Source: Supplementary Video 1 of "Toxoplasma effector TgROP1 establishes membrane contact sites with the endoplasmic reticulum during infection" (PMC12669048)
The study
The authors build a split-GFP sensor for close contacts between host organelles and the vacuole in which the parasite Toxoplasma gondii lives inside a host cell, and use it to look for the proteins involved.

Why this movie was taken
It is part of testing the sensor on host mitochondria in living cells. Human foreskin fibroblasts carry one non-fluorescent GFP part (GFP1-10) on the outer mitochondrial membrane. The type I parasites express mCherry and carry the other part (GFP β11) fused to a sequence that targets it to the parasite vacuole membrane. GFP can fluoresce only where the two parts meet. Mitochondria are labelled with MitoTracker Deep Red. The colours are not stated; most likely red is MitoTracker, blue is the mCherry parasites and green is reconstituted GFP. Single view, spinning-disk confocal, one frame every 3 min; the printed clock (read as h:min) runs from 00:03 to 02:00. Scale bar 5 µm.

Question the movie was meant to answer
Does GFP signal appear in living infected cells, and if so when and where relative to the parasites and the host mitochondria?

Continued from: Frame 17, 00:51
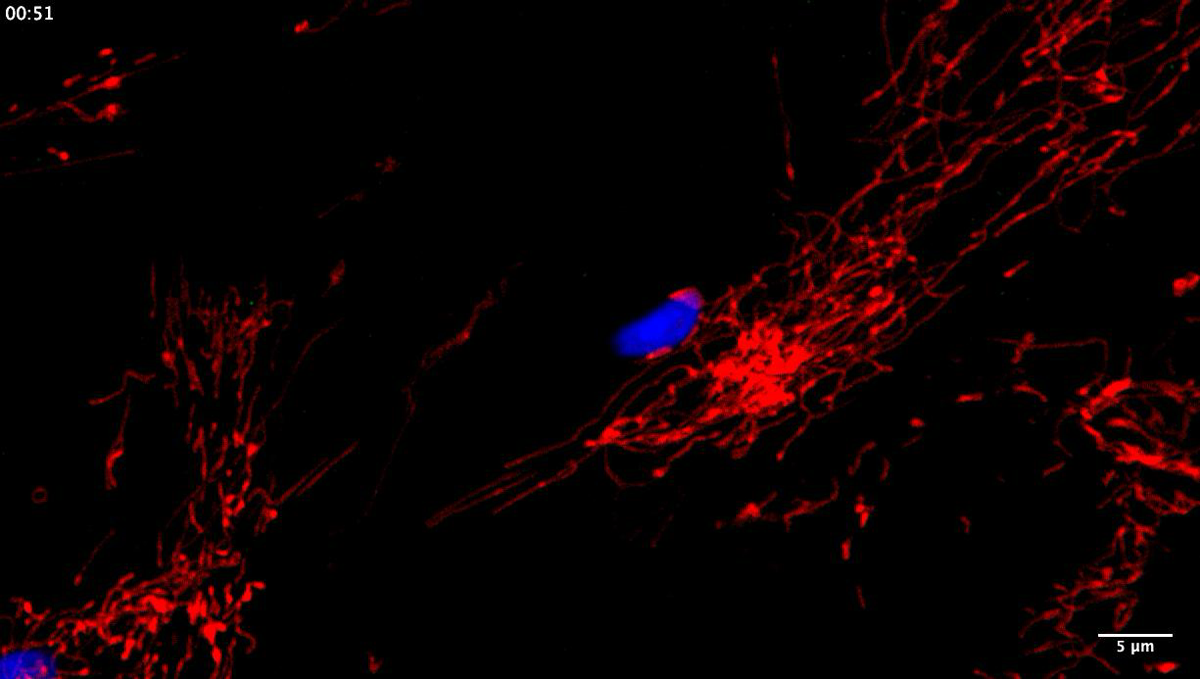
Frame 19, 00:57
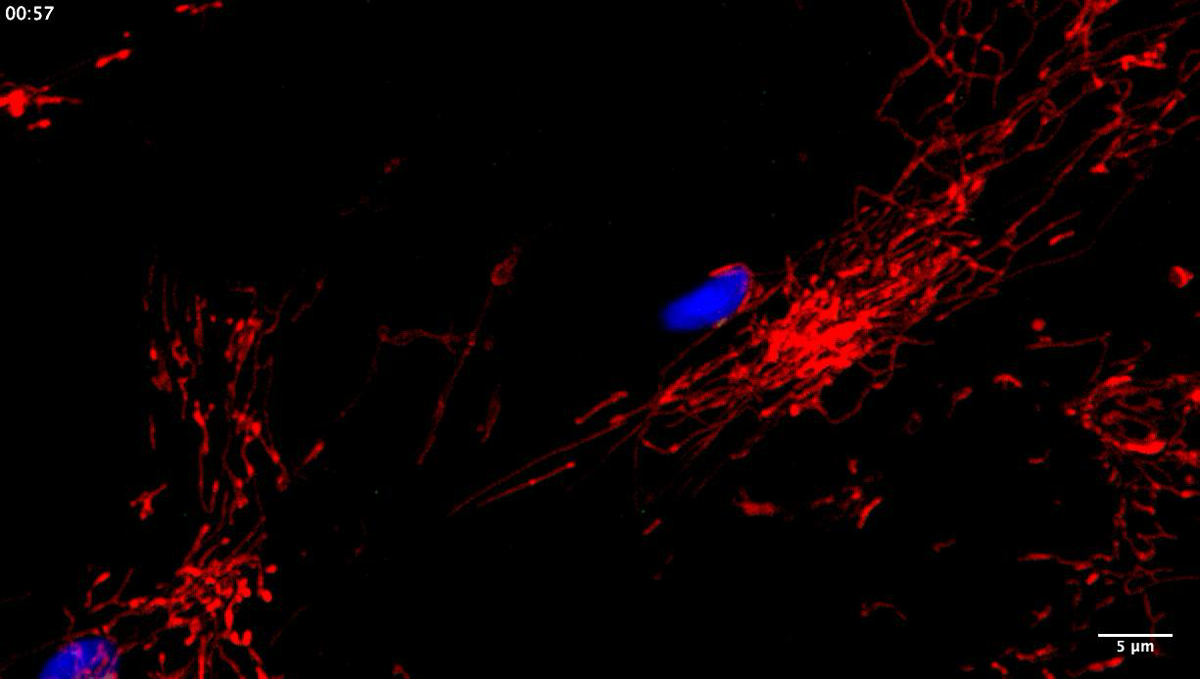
The sensor's first convincing GFP comes from the second parasite. At 00:54, as soon as most of its body is in view, a GFP patch about 1.5 µm long lies over it where MitoTracker label is dense, far brighter than any speck elsewhere. β11 on this vacuole has therefore probably already met GFP1-10 on host mitochondria, before the view opened on it. At 00:57 only a faint trace remains at the field edge, which cuts through that part of the parasite.

At the first parasite, host mitochondria are wrapping the near end. By 00:54 a separate short segment lines the flank between the two footholds, and by 00:57 cap and segment form an almost continuous thin arc round the tip, just outside the mCherry body, with fine strands from the mesh alongside. This outline favours host mitochondria over the parasite's own, and fits adhesion spreading along a vacuole membrane.

The flank strip nearer the opposite end carries a faint GFP point at 00:54. By 00:57 only a short piece under 1 µm stands out there, with a brighter GFP spot on it. A point on this contact zone has now recurred since 00:48, about 40 min after first apparent contact, so complementation in a tiny area is more likely than chance noise. The spot shifts between frames, so the contacting mitochondrion may be sliding or exchanging.

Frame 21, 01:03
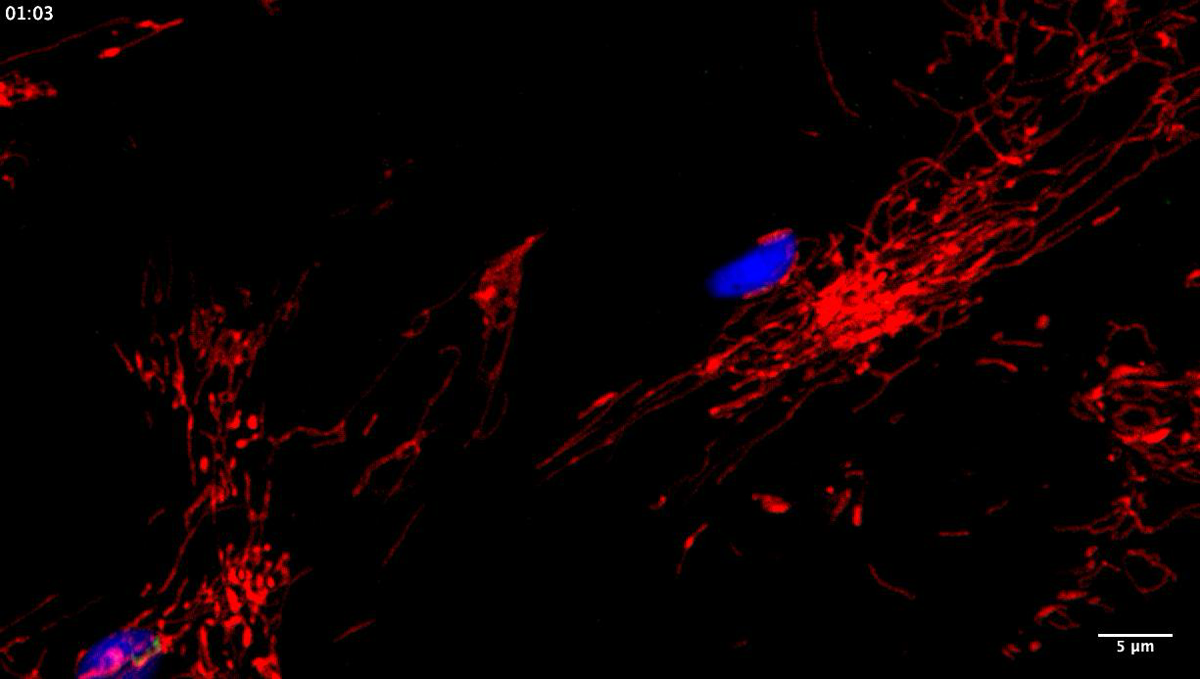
The second parasite's vacuole shows a sustained GFP streak where it meets host mitochondria. It is about 3 µm long at 01:00 and again at 01:03, when it is brighter and lies toward the end facing the fibroblast's mitochondrial cluster, alongside MitoTracker-labelled strands. Together with the patch at 00:54 this fits β11 on the vacuole membrane paired with GFP1-10 on mitochondria and a matured chromophore. GFP covers only part of the apparent contact, and the MitoTracker patch inside the mCherry body may be the parasite's own mitochondrion. Because this parasite was already GFP-positive when it came into view, its lag cannot be timed.

The first parasite keeps its mitochondrial cap and a thin strip on the opposite flank while travelling about 4 µm with the perinuclear mesh, which supports adhesion. Its GFP is nearly lost at 01:00, then faint points lie on the flank strip and, barely above noise, on the cap at 01:03. Few complexes, or small changes of focus on a tiny contact, would make such a signal flicker. Similar visible contact gives different sensor output in the two vacuoles, perhaps because the first is younger or displays less β11.

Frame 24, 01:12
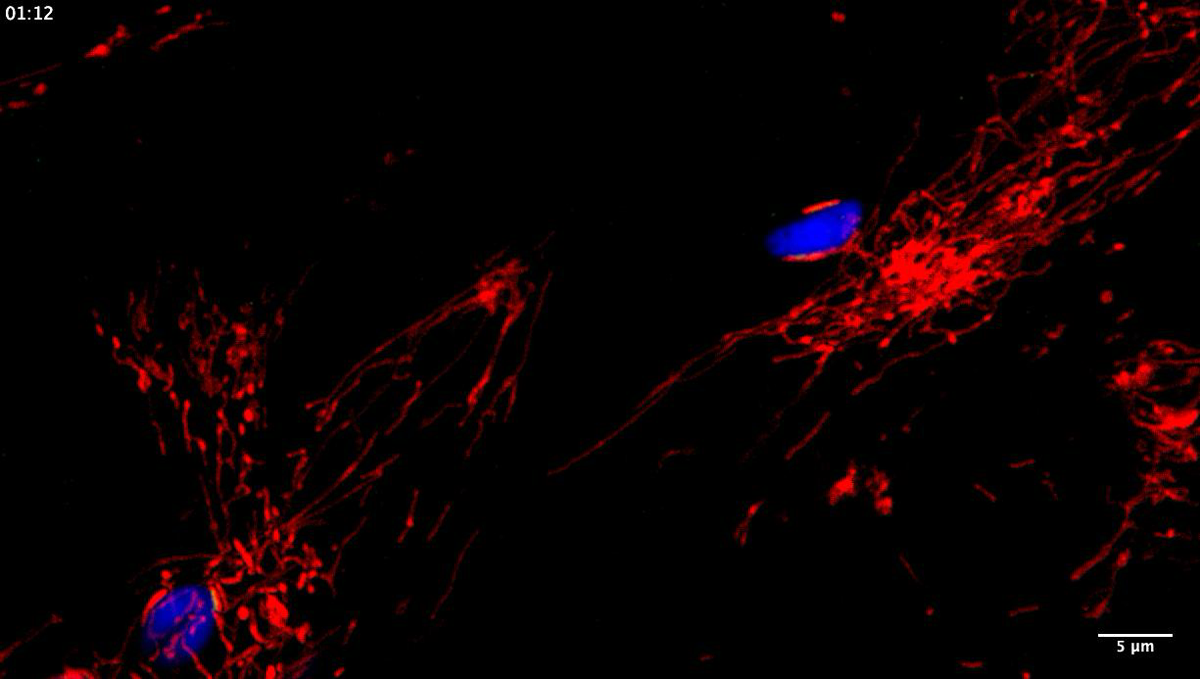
The first parasite now gives unmistakable reconstituted GFP, on the host mitochondria pressed along both flanks. By 01:06 the cap at its near end has become a straight strip about 2.5 µm long, lying just outside the mCherry body and so probably host rather than parasite. GFP overlaps part of this strip at 01:09, when points also lie along the mesh-facing strip; by 01:12 each side carries a thin GFP line about 2 µm long. Equally bright MitoTracker tubules in the mesh show none, which argues against bleed-through and fits GFP1-10 meeting β11 only at the vacuole. Continuous signal thus comes about an hour after first apparent contact, but less than half an hour after the cap first formed at 00:42–00:45. Delivery of β11 and chromophore maturation may therefore limit the signal more than the age of any one contact.

At the second parasite, GFP condenses from a streak over 2 µm long at 01:06 to a bright spot at 01:09, then a thin line at 01:12 where mitochondria curve round the vacuole. Turning or focus could explain the change in shape. Split GFP is nearly irreversible in other systems, so the sensor itself might stabilise these contacts.

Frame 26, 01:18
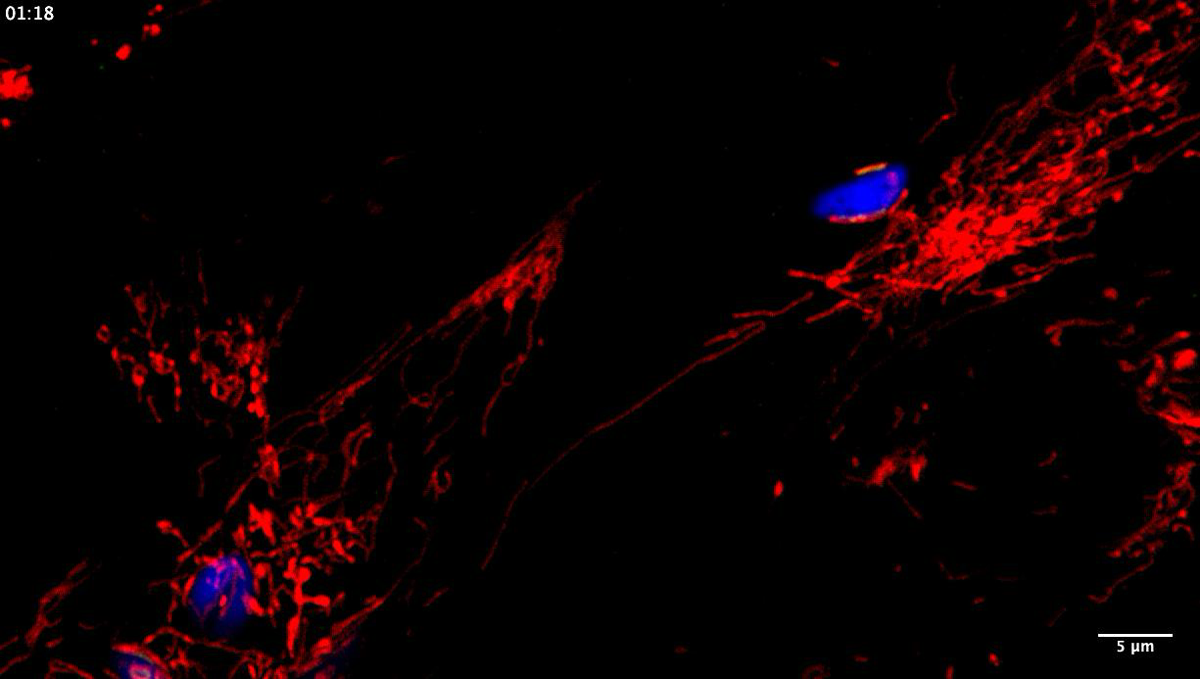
Reconstituted GFP is accumulating on the host mitochondria already held against the first parasite. The strip on the flank away from the perinuclear mesh stays about 2.7 µm long, with GFP over roughly 2 µm of it, yet that GFP strengthens through 01:15 and 01:18. More β11/GFP1-10 pairs are probably forming or maturing within an existing contact, rather than a wider one. On the opposite flank GFP stays patchy along a continuous MitoTracker strip, so either only parts lie close enough to the vacuole membrane or β11 is unevenly displayed there. MitoTracker tubules in the nearby mesh still show no GFP, and both strips travel about 4 µm with the parasite, supporting real tethering.

At the second parasite the GFP line is no longer evident from 01:15. Since split GFP rarely comes apart, focus change or rotation is likelier than lost contact; its mCherry is also dimmer and the surrounding mitochondria look thicker.

A third mCherry parasite enters at the field edge and is already GFP-positive. MitoTracker label curves over its outline, a thin GFP arc lies just inside it, and a stronger GFP patch overlies the body, where a mitochondrion could be pressed on the face of the vacuole toward or away from the viewer. Part of the MitoTracker label there may be the parasite's own.

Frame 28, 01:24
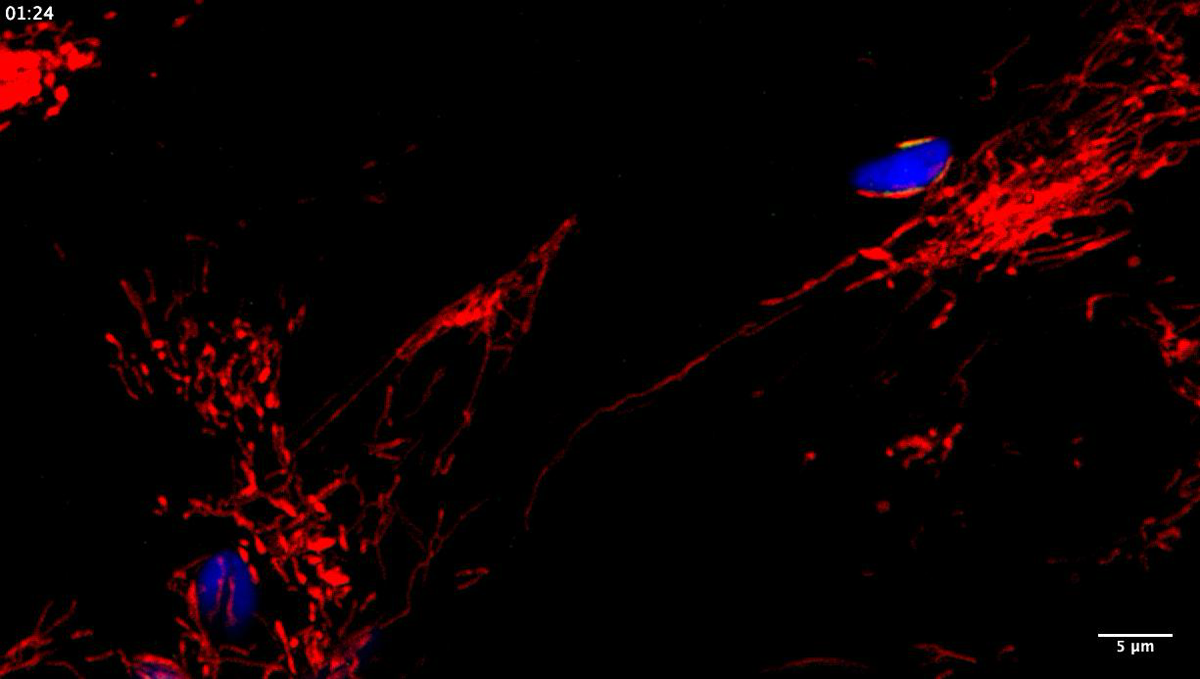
Host mitochondria now line much of the first parasite, and the sensor is reporting contact along both flanks. On the side facing the perinuclear mesh, the MitoTracker strip and the near-end patch form an almost continuous arc about 6 µm long by 01:24. The GFP that was patchy at 01:18 now runs as a thin line along much of this arc, mostly on its parasite-facing edge. That placement is expected if GFP1-10 pairs with β11 only where the outer mitochondrial membrane faces the vacuole, although the offset is near the resolution limit. On the opposite flank, GFP strengthens again in the middle of the strip while its tips show mainly MitoTracker, perhaps because contact there is newer or looser. The nearby mesh still shows none.

The second parasite shows no clear GFP. The paired MitoTracker lines over its body fit its own looped mitochondrion, so they need not mean host contact. The surrounding host mitochondria appear as shorter rods, through fission or focus change.

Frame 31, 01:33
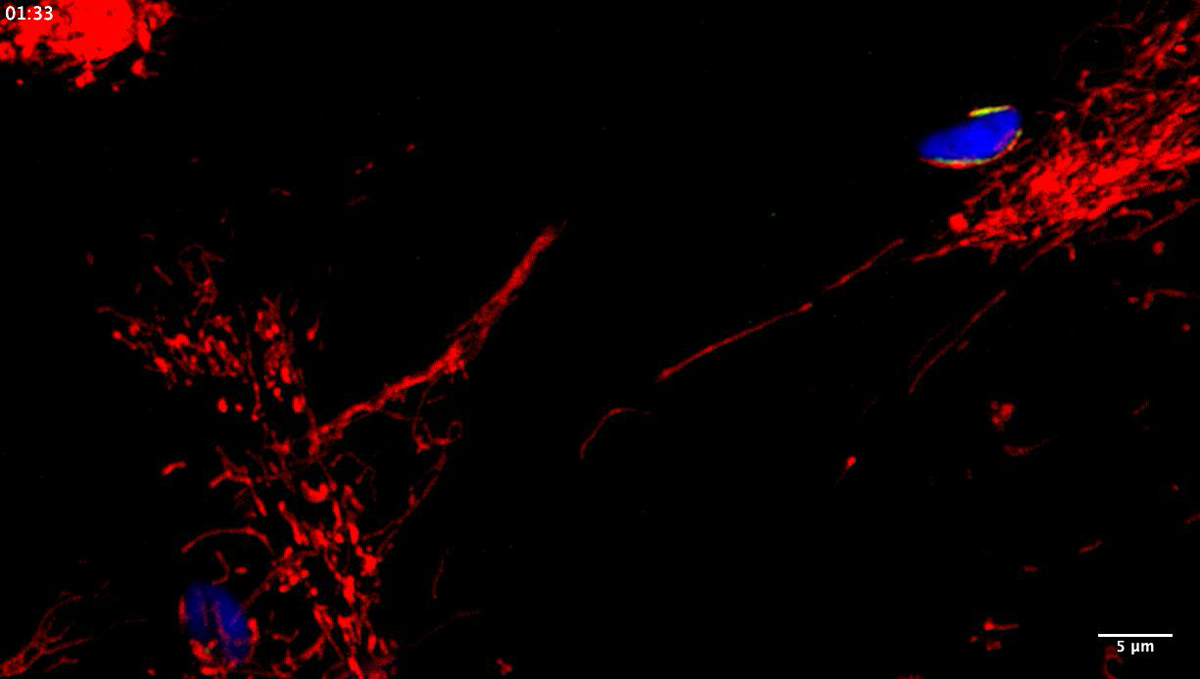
Reconstituted GFP keeps building on the host mitochondria held against the first parasite. On the flank away from the perinuclear mesh, the strip stays about 2.5–3 µm long, but by 01:30 GFP fills most of it, including tips that showed mainly MitoTracker at 01:24. Those tips were therefore probably already in contact and short of paired or mature GFP. Along the mesh-facing arc, a GFP line now about 6 µm long runs inside the MitoTracker edge, while the near end remains beaded, perhaps from uneven apposition. The outer strip mirrors that inward offset: on both flanks GFP sits slightly closer to the parasite than MitoTracker, by less than 0.1 µm. A sideways channel misalignment would shift both the same way, so the offset fits pairing on the vacuole-facing side of the outer membrane, although it lies below optical resolution. The parasite, its strips and the mesh travel about 5 µm together, and mesh mitochondria still show no GFP.

The second parasite lacks clear GFP apart from a faint point at 01:33. In its neighbourhood, a fan of fine tubules narrows into one dense bundle, probably as a fibroblast process contracts, although focus could contribute.

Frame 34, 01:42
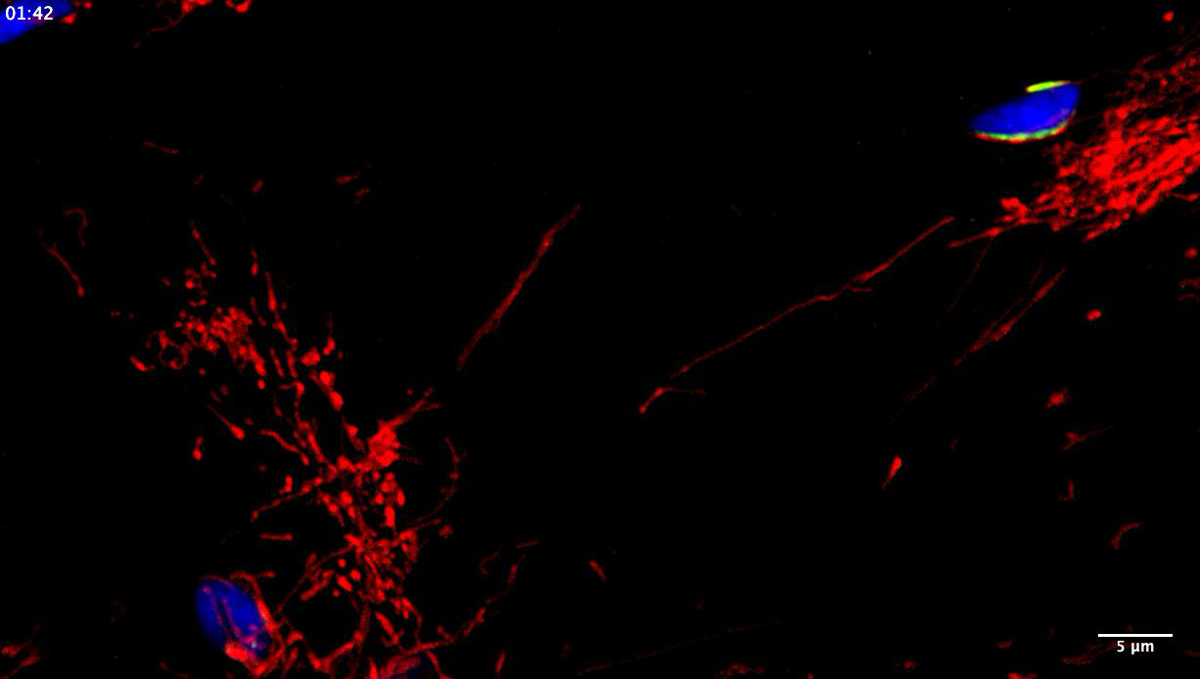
At the first parasite, β11/GFP1-10 pairing is still building, most clearly on the mesh-facing side. By 01:42 the thin GFP line along that arc has become a brighter, nearly continuous band of about 6–7 µm, reaching round the near end where it was beaded at 01:33. Since MitoTracker already lined most of this arc at 01:24, new complementation or maturation within an existing contact explains the gain better than newly recruited mitochondria. The opposite strip stays about 3 µm long, with strong GFP and MitoTracker along its length. Both travel with parasite and mesh, whose mitochondria still lack GFP, so signal remains restricted to the vacuole interface.

The second parasite regains faint GFP at 01:42, as a streak under 1 µm on the host mitochondrion lining its flank and a point over one end. There was none at 01:36–01:39 beyond noise, while MitoTracker-labelled mitochondria already lay along its side and end. Its mCherry also brightens as more of the body comes into focus, so refocusing onto an existing contact is more likely than new pairing.

In the neighbouring fibroblast, the dense bundle thins, leaving an isolated strand beyond a basal clump, probably as mitochondria withdraw toward the cell body, or as part of the bundle leaves focus. Another mCherry parasite enters at the field edge without evident GFP.

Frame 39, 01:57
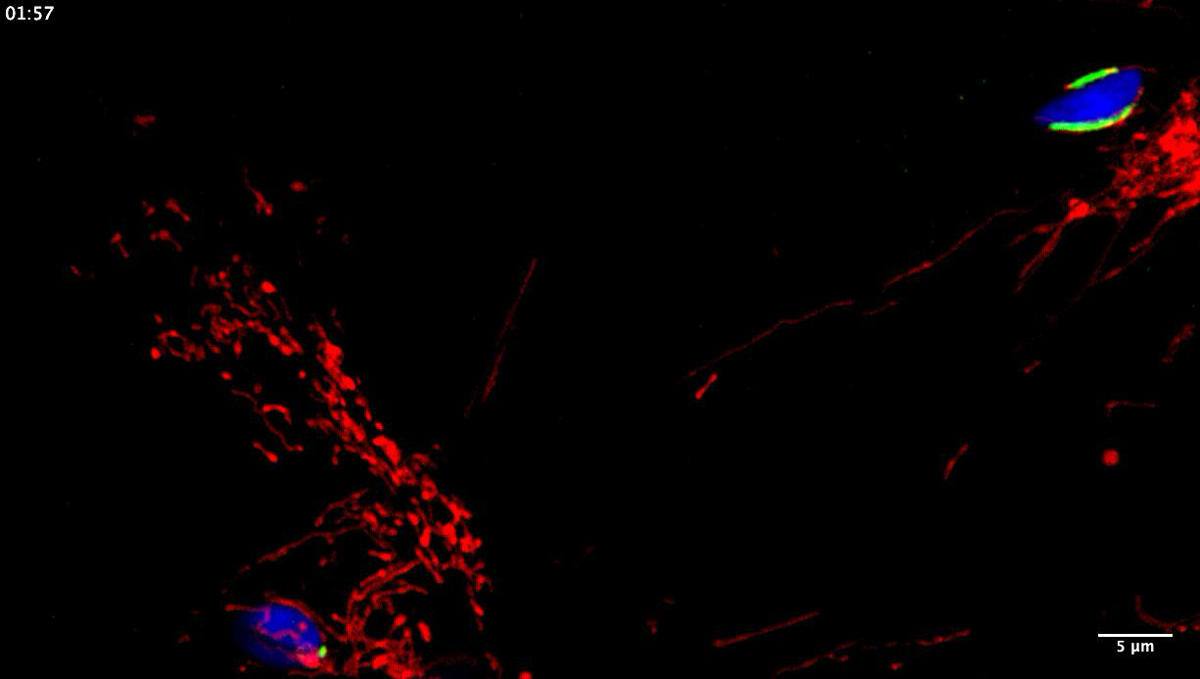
The mitochondrion held on the first parasite's outer flank loses most of its MitoTracker label while its surface GFP persists. Between 01:42 and 01:45 the label under the GFP falls by about two-thirds, leaving a thin thread with a bead near each end, and it stays low to 01:57. GFP there dips briefly, then recovers and strengthens, and its strip lengthens from about 3 to 3.8 µm. So sudden a loss in one place, with the mesh-facing strip still labelled, does not look like bleaching. The matrix may have depolarised, or thinned or retracted while outer membrane stayed stuck to the vacuole; a small focus shift could contribute. In other work, mitochondria touching this vacuole shed outer-membrane structures that lack matrix proteins (PMC10732070), which this resembles but does not prove.

The mesh-facing GFP band thickens while staying about 6.5 µm long, so complexes are probably being added or maturing within an existing contact. A thin MitoTracker line round the near end shows little GFP. Mesh mitochondria still show none.

At the second parasite, a GFP streak about 2 µm long lies on the flank mitochondrion at 01:45 and is gone by 01:48. A spot about 1 µm across then forms at the end nearest host mitochondria, bright at 01:51, dimmer at 01:54 and bright again at 01:57. Such switching fits focus or rotation better than lost pairing.

Beyond the mesh, one long host tubule is interrupted by 01:57, through fission or leaving focus.

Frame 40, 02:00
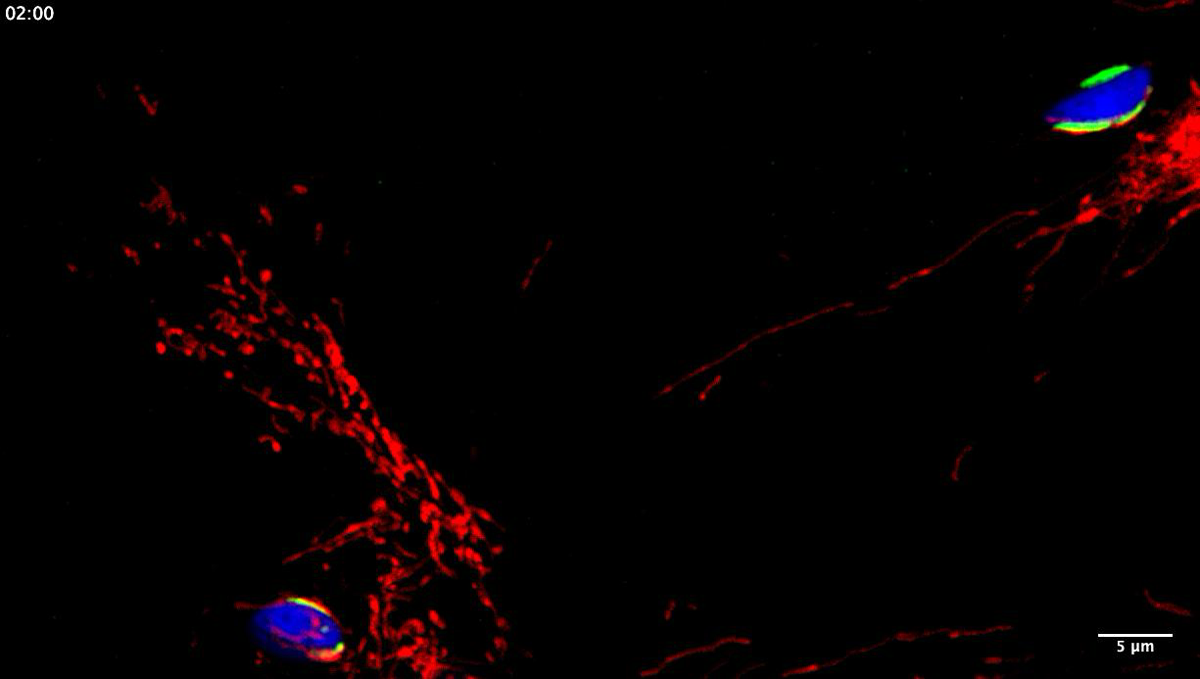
The second parasite's vacuole now shows reconstituted GFP at two sites. A streak about 3 µm long covers the host mitochondrion on its flank, which showed no GFP at 01:57 but carried a shorter streak at 01:45, and the end spot has become a streak of about 2.5 µm. Chromophore maturation takes hours in vitro (PMC6342966), so slight rotation or refocusing probably revealed much of this sudden gain. The same MitoTracker-labelled strand seems to continue beyond the parasite without GFP, as expected if GFP1-10 covers the mitochondrion but meets β11 only at the vacuole. The looped label inside the mCherry body remains largely GFP-free, supporting its identity as the parasite's own mitochondrion.

At the first parasite, both GFP bands persist. MitoTracker, already reduced in the outer strip since 01:45, is now almost absent there but still edges the mesh-facing band, so dye loss or outer membrane left without matrix is possible, though the apparent refocusing may add to it.

Surrounding host mitochondria rearrange without GFP. In this movie, then, complementation appears in living cells as faint points before the first hour and as continuous bands soon after it, and stays confined to parasites and the mitochondria against them.

